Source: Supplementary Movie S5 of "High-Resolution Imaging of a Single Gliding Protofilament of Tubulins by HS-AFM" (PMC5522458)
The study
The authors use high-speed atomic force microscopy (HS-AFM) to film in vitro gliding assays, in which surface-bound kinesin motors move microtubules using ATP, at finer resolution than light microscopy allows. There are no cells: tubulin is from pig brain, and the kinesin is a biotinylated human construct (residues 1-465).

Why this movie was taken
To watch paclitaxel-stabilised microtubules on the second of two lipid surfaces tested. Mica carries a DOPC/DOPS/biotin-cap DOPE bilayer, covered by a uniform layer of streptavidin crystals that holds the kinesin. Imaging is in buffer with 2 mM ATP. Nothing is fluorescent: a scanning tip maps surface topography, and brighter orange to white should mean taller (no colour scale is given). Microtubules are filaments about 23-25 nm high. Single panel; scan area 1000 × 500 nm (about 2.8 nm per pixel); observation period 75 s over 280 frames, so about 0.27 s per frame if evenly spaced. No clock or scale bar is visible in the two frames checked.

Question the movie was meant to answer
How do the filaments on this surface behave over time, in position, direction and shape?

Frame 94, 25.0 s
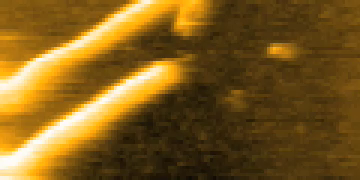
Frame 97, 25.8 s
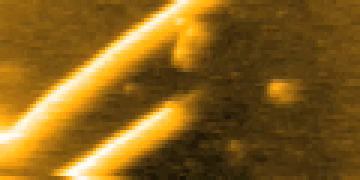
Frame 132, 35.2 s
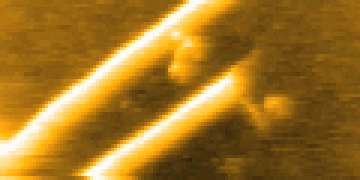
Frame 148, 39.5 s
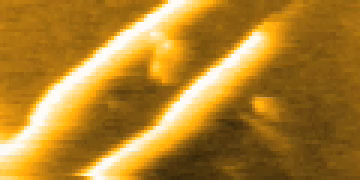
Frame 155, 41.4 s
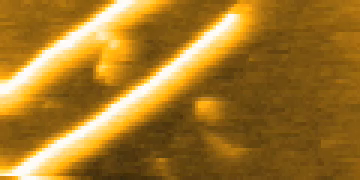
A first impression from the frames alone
Gliding tube's frayed leading end forks next to a surface bump and sheds a strand of about 0.1 µm. Frames show: the low extension leans off axis (27-29 s), curves to the isolated bump (about 31 s) and forks (about 32 s). Its outer tip then stays by the bump while the tube advances. From about 34 s the strand's inner end stays put too, and by about 39 s a gap is clear. The strand stays near 0.1 µm, so the split does not run on down the tube; the piece breaks at its base. Known: frayed leading ends are proposed to unzip when separate kinesins bind their parts (PMC5175155). Inference: the strand is one or a few protofilaments, and the bump is a motor cluster or sticky obstacle that captured one branch. Tip damage or attached debris could look similar.

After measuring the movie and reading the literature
Gliding microtubule sheds a strand from its tip
In one event, a motor-driven microtubule stalls next to a small bump and leaves behind a thin strand about 0.1 micrometre long from its frayed front end; the paper already reports this split, and the one loose end is that the freed strand then glides off along a curved path.

What could not be tested comes first. There is no ATP-free movie, tip-force series or height scale, and only one event, so cause and composition are inferred.

The event itself is real (1 of 1 exposed leading ends in this movie). The shorter microtubule carries a low extension at its front. Between 26 and 31 s this leans off axis and bends towards an isolated bump, and by 32 s it has forked. Measured against the bump, the tip advances at about 35 nm/s, nearly stalls from about 31 to 33 s, then goes on at about 48 nm/s. The branch beside the bump stays put at 34-37.5 s, and a gap separates it from the tube by about 39-39.5 s; once free it is 104-112 nm long.

The first reader's list stops too early. The strand glides off along its own axis, pauses at 46-57 s, and curves left: 66 degrees up to frame 248 and about 110 degrees if the fainter last part is the same object. Two fixed spots hold within about 20 nm, so drift does not explain this. Gliding argues for tubulin rather than inert debris.

The best explanation is that part of the tapered end was held near the bump while motors behind pushed on, so the taper buckled and broke. Several measurements count against the fuller story. The branch passes beside the bump, and the strand stops again where no such bump is present, so capture by the bump is not shown. The crude height, about 6 nm, exceeds the paper's single protofilaments. The tube's later 7-degree turn is no larger than the change it had already made before the split, so it cannot be credited to it. Slower gliding of protofilaments, separate motors pulling on the two parts, or tip damage remain possible.

As a finding, this is in the source paper. The legend reads 'Splitting of PF from gliding MT and its motility'; the text gives collision with dead kinesins or obstacles, bending and breaking, and Fig. 4b draws it. Tip splitting recurs in 1 of 4 other movies opened (S4), on the other lipid and without this kind of bump. PMC5175155 had already shown frayed ends splitting into curved gliding bundles.

What is left is small. The authors call the motion of their split protofilament translational, whereas this one curves at about 0.3 um radius, near values published for bundles and taxol protofilaments. With one partly hand-guided track, a small bundle, a curved protofilament and random wander cannot be told apart.

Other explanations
1. Velocity mismatch or separate kinesins unzipping the end, bump incidental (about 35-40%; overlaps with the best explanation, as both are motor-driven splitting). For: protofilaments move slower than tubes; here 30 against 48 nm/s; PMC5175155 explains bundle shedding this way. Against: the stall starts as the branch reaches the bump. One event cannot decide.
2. Tip-scanning damage (about 18%). For: the end is scanned every 0.27 s, with no force control. Against: an extension is present in the earlier frames viewed from 40 on, and bundles split under fluorescence without a tip. Not excluded.
3. Attached debris or a loose protofilament met at the tip (about 10%). For: loose protofilaments exist in this assay. Against: the branch is continuous with the extension, and no strand is seen ahead of it.
4. Image artefact or drift (under 2%). Against: two fixed spots hold within about 20 nm while strand and tube move differently.

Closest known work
Nearest: PMC5522458 (opened), the source: same movie, event and mechanism. Left over: the tracked curved path of the freed strand, 1 event.
PMC5175155 (opened in part): frayed leading ends split into bundles of about 5-8 protofilaments that break off, glide more slowly and curve at 0.23 +/- 0.2 um; quotes 0.245 +/- 0.105 um for taxol protofilaments; no motion or bundles at 0 mM ATP. Differs: half-tube bundles, fluorescence, no bump. Curved gliding of split pieces is therefore already known for bundles.
PMC9719553 (opened in part): over 95% of breaks in gliding microtubules follow pinning of the leading tip. Differs: whole-tube breakage.
PMC3416812 (abstract only): kinesin walks on one available protofilament of zinc sheets. Differs: motor moves, not filament.

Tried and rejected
A threshold tracker locked on to the bump's halo and was discarded. The first combined script printed nothing and was split and rerun. Absolute height could not be recovered: no colour scale, tube near clipping. Most frames of S4 and S1 are near-duplicates, so no speeds were taken from them. Drift as the cause of strand motion was rejected with two fixed spots. The claim, in my first version, that the tube turned because it was relieved by the split was withdrawn, since its axis had changed more before the split.

